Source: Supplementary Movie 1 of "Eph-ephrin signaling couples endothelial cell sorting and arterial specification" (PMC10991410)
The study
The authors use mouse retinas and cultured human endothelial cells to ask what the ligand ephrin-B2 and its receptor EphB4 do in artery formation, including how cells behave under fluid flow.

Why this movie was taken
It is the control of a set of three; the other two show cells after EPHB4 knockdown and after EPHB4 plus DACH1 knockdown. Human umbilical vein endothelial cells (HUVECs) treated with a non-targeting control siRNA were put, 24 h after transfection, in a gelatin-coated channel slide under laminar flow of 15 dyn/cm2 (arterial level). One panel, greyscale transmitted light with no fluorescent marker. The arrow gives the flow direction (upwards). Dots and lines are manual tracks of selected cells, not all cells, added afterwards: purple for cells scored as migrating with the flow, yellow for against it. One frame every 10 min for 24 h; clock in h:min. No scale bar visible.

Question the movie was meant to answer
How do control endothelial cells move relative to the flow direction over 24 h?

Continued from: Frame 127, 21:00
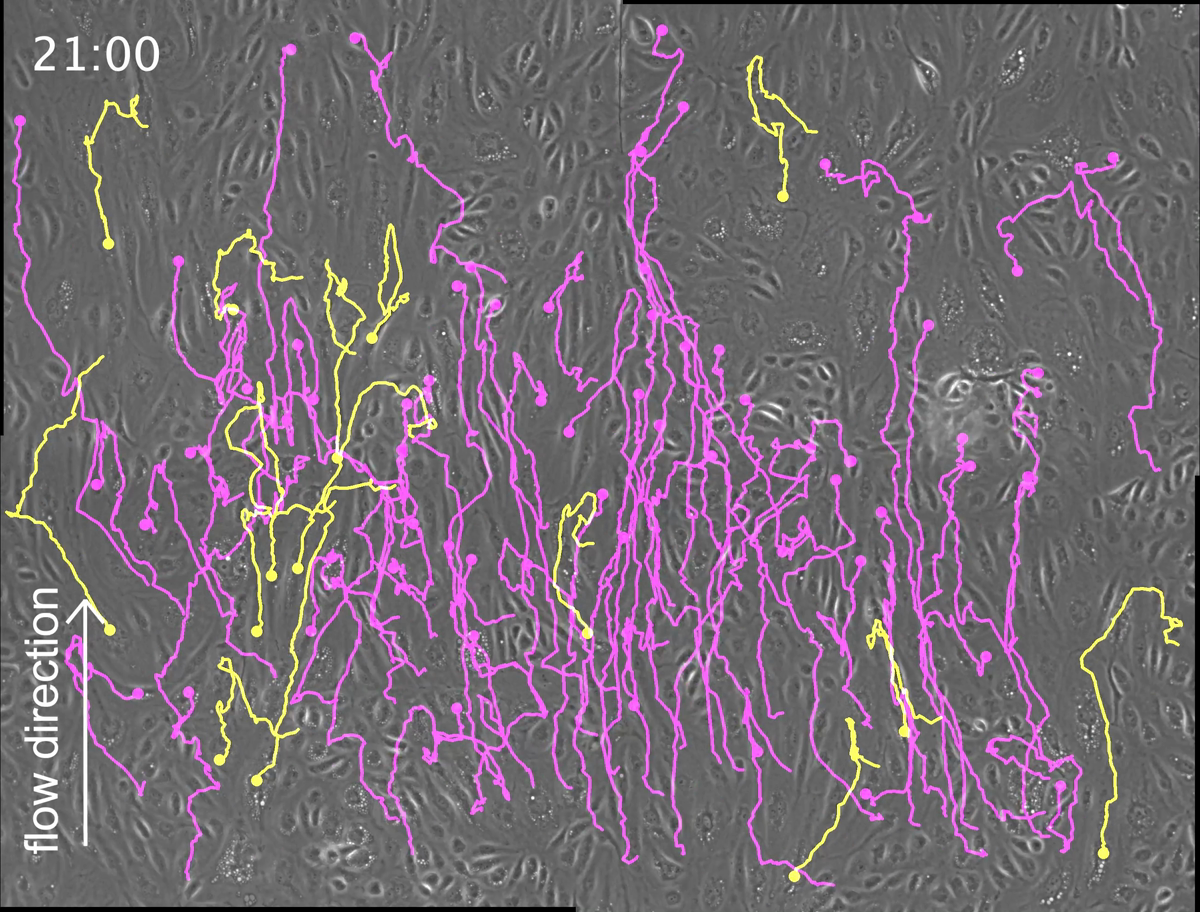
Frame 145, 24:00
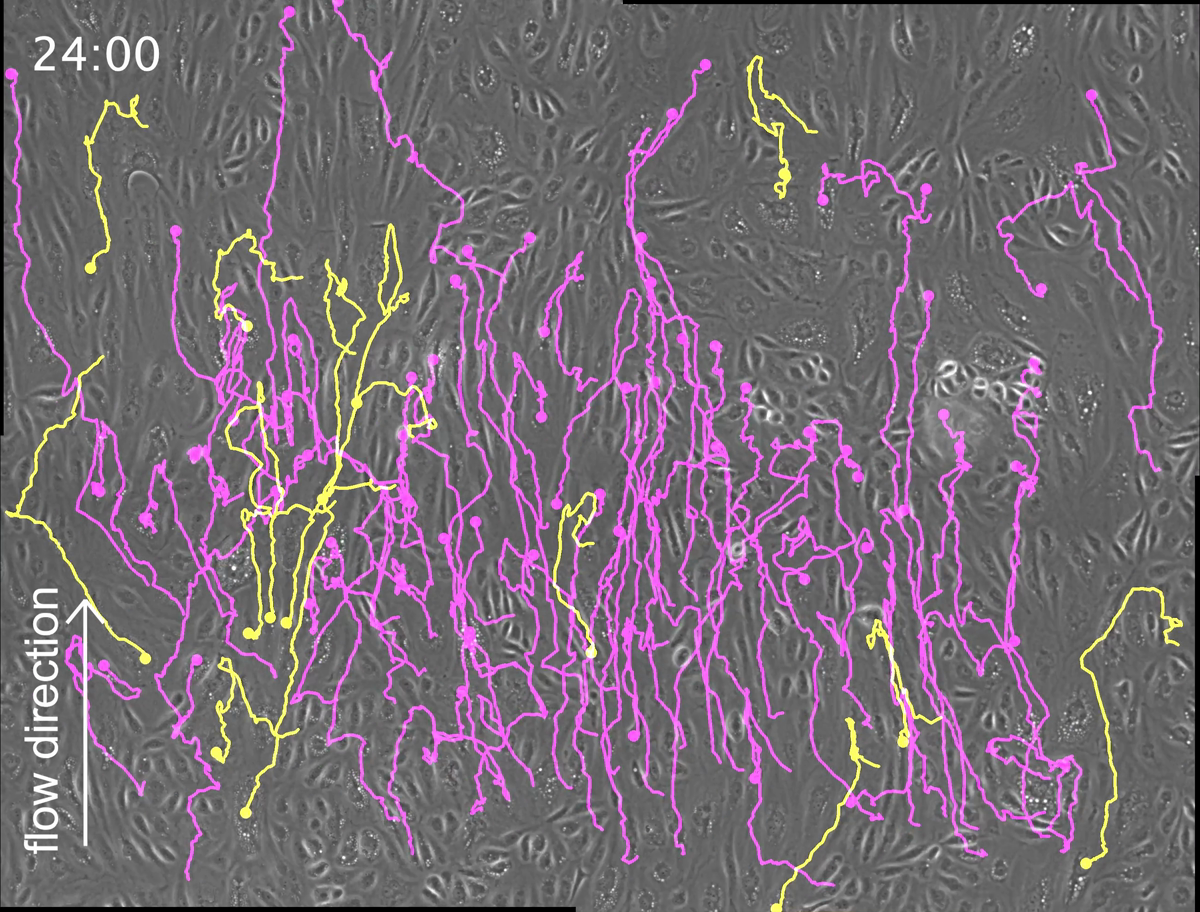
By 24 hours the sheet has one dominant direction with a persistent minority. Most against-flow cells crawl farther upstream, the fastest about as far as the quickest downstream cells. A few stall, the one that had edged back turns upstream again, and another far downstream now edges back in its turn. Many downstream cells advance slowly, while others retreat, one central cell as far as the fastest upstream mover. Polarity is therefore durable but still reversible, while spindle alignment with the flow has held steady.

The central file is not simply dissolving: its leader leaves at the field's edge around 22:30, having crawled out of view, and the cell that had slipped back takes the oblique route of the one that overtook it, nearly reaching where that cell was at 21:00. This revives following, through junctions or a local substrate cue, though neither is visible.

Division continues: a cell beside the file rounds up and, between 22:00 and 22:10, splits into two daughters that flatten within half an hour.

So tracked control cells mostly migrate with arterial-level flow, and unmarked cells shift the same way, ever more slowly. This is unlike retinal arteries, where endothelial polarity points against flow (PMC4401640). EPHB4's role needs the knockdown movies.

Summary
Control HUVECs are a model vessel lining. From other work, they sense shear at their surface and junctions and convert it into front-rear polarity through Rac, Cdc42 and RhoA, although none of these is visible here. At 00:00 the sheet was disordered, with spindle-shaped and flat cells sharing no axis. The cells then did two things on different clocks. Most tracked cells crawled downstream by 03:00 and were fastest from 03:00 to 06:00, as late starters joined. Alignment with the flow built up more slowly: a third of the cells lay within 30 degrees of the flow at the start, about half at 03:00 and about 70% at 09:00, and this largely held to the end. Many against-flow cells first drifted downstream or sideways. Six turned upstream between 06:00 and 09:00, most were moving upstream by 12:00, and all tracked ones did so between 15:00 and 18:00. The downstream majority was slowing by 15:00 and stayed slow, with more cells retreating, while most against-flow cells kept going. The cells probably polarise individually, at different times and reversibly, but with a strong shared bias. Crowding or adaptation could explain the slowing. Cells divided under flow, with rounding, splitting and re-spreading seen around 05:20, 12:00, 17:00 and 22:10.

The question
Most tracked control cells move with the flow (65 scored with it, 15 against), and a small minority ends upstream. Unmarked cells give the same answer: away from the tracks the sheet shifts downstream, mostly in the first 15 h and in its downstream half. The long, near-parallel downstream tracks at 06:00 and 12:00 show the main direction, and those at 18:00 and 24:00 show it persisting alongside a distinct upstream minority. Drift is an unlikely cause, because an out-of-focus landmark drifts sideways and slightly upstream, mostly in the first six hours. The exact ratio is uncertain because cells were selected, and the classes separate partly because they were scored on movement. In the companion EPHB4-knockdown movie, 36 of 79 tracked cells are scored against flow, which suggests that EPHB4 restrains upstream migration, with the same caution about selection. A no-flow control would be needed to show that shear sets the bias.

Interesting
Upstream migration starts late. Several against-flow cells lie downstream of their start at 06:00, then turn at different times under unchanged shear. Because the sheet is aligning with the flow meanwhile, they reverse along a shared axis. They may need hours to repolarise or to change gene expression. I am fairly sure of the delay, but not of its cause. Golgi and Rac reporters, with all cells tracked without prior scoring, would test this.

Some cells appear to follow one another. The second cell of the central file repeatedly reached positions its leader had held three hours earlier. After 18:00 that cell slipped back and was overtaken, then took the oblique route of the cell that had passed it. Junctional pulling or a substrate trail could explain this. My confidence is low to moderate, with only three cells. Labelled VE-cadherin, junction blockade and patterned substrates could separate these.

Compact groups of small, rounder cells stand out just downstream of mid-sheet from about 12:00, and are dense at 18:00 and 24:00; another crowds the upstream edge late on. They could reflect local division or jamming of arriving cells. I am fairly sure they are there, but unsure of their origin. Nuclear labelling with lineage tracking, with and without blocked proliferation, would distinguish these.

